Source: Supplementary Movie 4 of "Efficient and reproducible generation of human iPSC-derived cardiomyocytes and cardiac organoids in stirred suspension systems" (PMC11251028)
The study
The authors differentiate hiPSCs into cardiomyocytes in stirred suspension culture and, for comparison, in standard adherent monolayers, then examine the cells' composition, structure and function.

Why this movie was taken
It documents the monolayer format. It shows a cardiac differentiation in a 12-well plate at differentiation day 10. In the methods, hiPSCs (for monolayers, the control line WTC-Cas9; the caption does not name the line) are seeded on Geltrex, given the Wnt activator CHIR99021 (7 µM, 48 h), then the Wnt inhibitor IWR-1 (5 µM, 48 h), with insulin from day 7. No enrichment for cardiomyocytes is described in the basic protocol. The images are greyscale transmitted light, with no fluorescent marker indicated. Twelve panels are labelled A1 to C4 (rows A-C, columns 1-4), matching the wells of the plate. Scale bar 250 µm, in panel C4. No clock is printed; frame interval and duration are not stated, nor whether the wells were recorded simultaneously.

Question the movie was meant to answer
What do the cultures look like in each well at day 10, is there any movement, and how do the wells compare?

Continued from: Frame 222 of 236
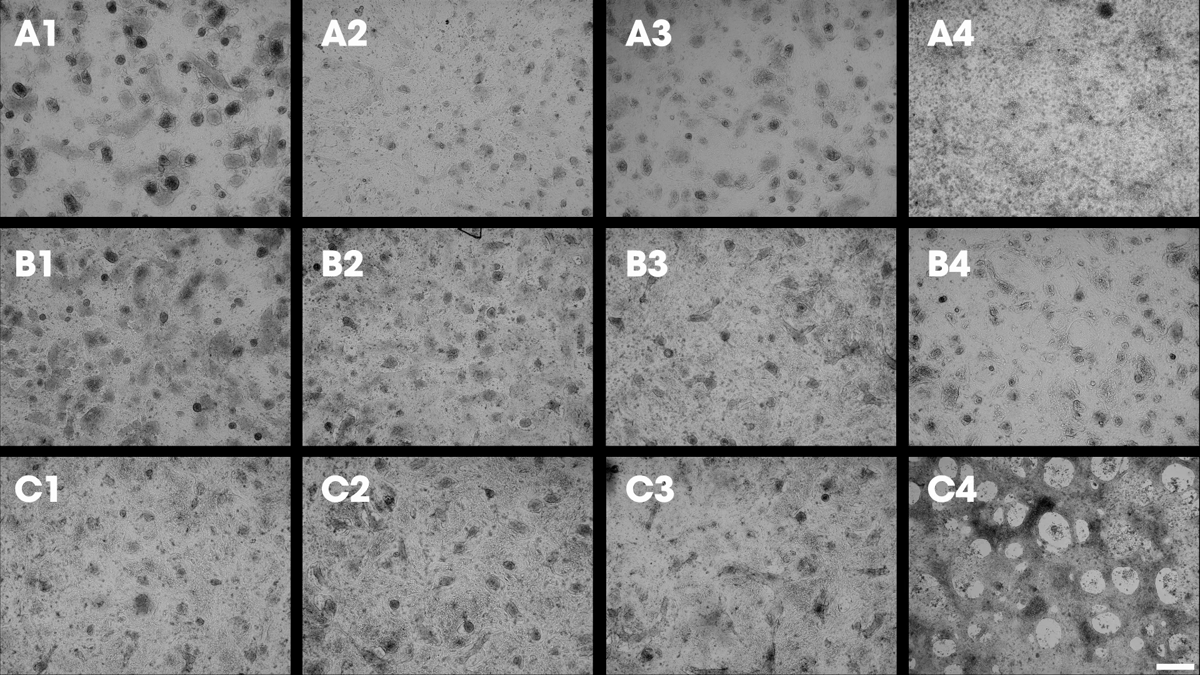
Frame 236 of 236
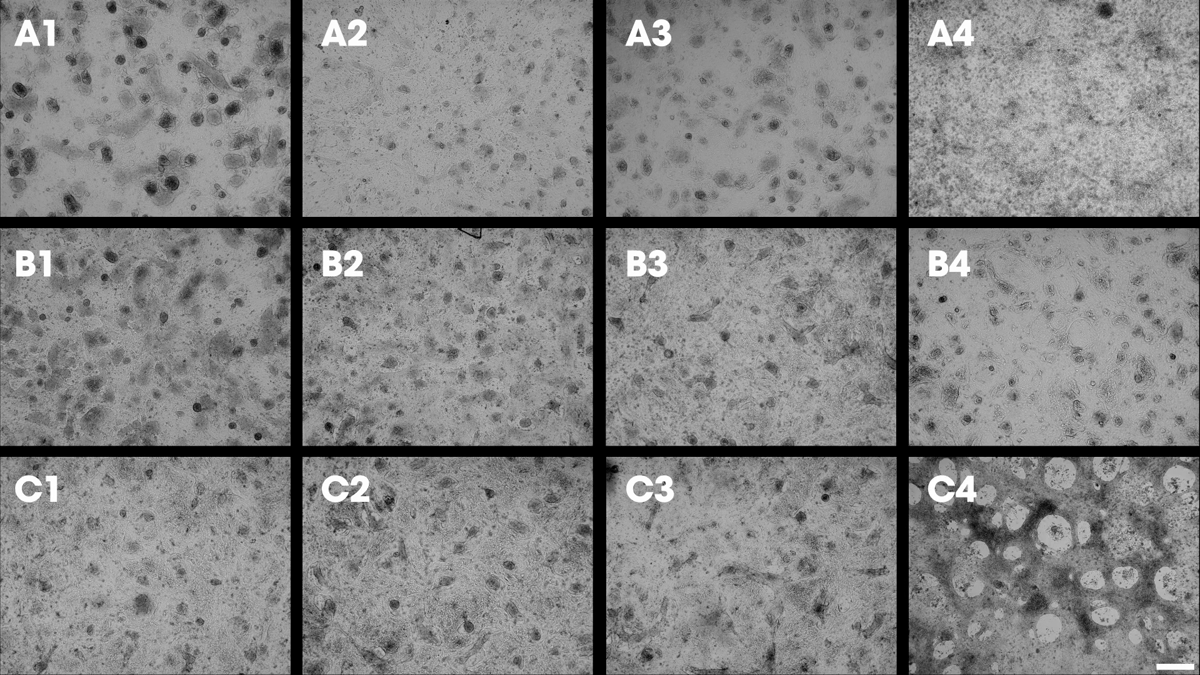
The C4 sheet completes one more beat and ends the movie as the next begins. The cells beside the central opening were already dense at frame 222. By frame 225 the lower openings flatten and the bottom knots darken. The upper cells then let go, and the central opening is tall by frames 229 to 232 while the lower openings recover later, as expected if calcium falls later there. From frame 233 the central opening shortens and rounds, and at frame 236 the band to its left is dense while the lower openings are still tall, about twelve frames after the same state at frame 224.

This last onset is new. After frame 231 the sheet no longer matches any earlier frame and A3 does not dim, so the recording continues past the point where it was cut before, and the rhythm holds.

A4 stays contracted after its wave and begins to relax at the end, and scattered clumps in B1, B2, B3 and row C still twitch. Wells given the same protocol therefore differ in strength and coordination of beating as well as organisation. Beating strongly suggests cardiomyocytes in nine of the twelve fields, but without markers their purity, and the reason A2, A3 and B4 are quiet, remain open.

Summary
These hiPSC descendants, ten days into Wnt activation and then inhibition, differ between wells in organisation and in how their contractile cells are coupled. In C4 they form a dense, connected sheet around rounded thin or cell-free openings, and this sheet beats strongly, displacing tissue by tens of micrometres. In each cycle, tissue around and above the central opening shortens first and the lower edge follows about half a cycle later (frames 105 to 113). The upper cells release while lower cells still pull, so the central opening is tallest during staggered relaxation (frames 60, 115). A4 beats as a thin layer: a weak wave of one or two micrometres starts at its right edge near frames 8, 56 and 104 and crosses the field in about five frames. In A1, B1, B2, B3 and C1 to C3, scattered clumps darken abruptly, stay dark for roughly 13 to 17 frames and recover more slowly, mostly out of step with each other. A2, A3 and B4 show no such events. Spontaneous depolarisation, calcium release and myosin pulling on actin probably drive all of this. Frames 116 to 230 replay frames 1 to 115, and the last few frames continue the recording. Openings and bands regain their shapes, so the sheet tolerates the load over the filmed beats.

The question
The movie answers this largely. On appearance: A1 and A3 hold compact clumps, A4 a fine-grained layer, B3 and much of row C clumps with strands, and C4 a perforated sheet (frame 1). On movement: nine of twelve fields contract, in three grades. C4 beats as a whole sheet (about eight cycles in 115 frames), A4 as a weak coordinated wave (three beats, 48 frames apart), and seven wells as independent islands, repeating about every 32 to 45 frames in B2, B3 and row C and more rarely in A1 and B1. At normal viewing only C4 is obvious. Repeated fast shortening and slower recovery strongly suggest cardiomyocytes. The movie does not show how pure they are, why A2, A3 and B4 are quiet, or whether those wells beat more rarely or outside the field. Without a frame interval, no beat rate can be given. One plate cannot establish how variable the protocol is.

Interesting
First, shortening travels: downward through C4 in about half a cycle, and from right to left across A4. Excitation probably enters each field from beyond those edges, slowed in C4 by winding paths around the openings; slower force development could look similar. In paced and spontaneous hiPSC-cardiomyocyte sheets, excitation spread in one direction while the contraction wave started at several sites (PMC7511828), so motion alone does not map excitation. I am fairly sure of the order, not its cause. Voltage or calcium imaging with motion tracking, with gap-junction block, would separate these.

Second, rates differ between wells and between islands in one well, while C4 cycles lengthen only from about 12 to 14 frames. Isolated stem-cell-derived cardiomyocytes beat at widely scattered intervals (PMC8178324), so the islands may simply be uncoupled. Timestamped, longer recordings, and connexin 43 staining between islands, would test this. Repeated video frames, including two longer holds near frames 61 to 69, limit finer timing.

Third, coordinated beating appears only where cells form a continuous layer (A4, C4). Connected tissue may favour cardiac fate or coupling, or abundant cardiomyocytes may build the layer themselves. Culture density alters how hPSCs survive and respond to CHIR99021 (PMC5989659), so local density is a plausible common cause. With two wells, this is a guess. Graded seeding densities, early time-lapse and cardiac troponin T staining of all wells would test it.

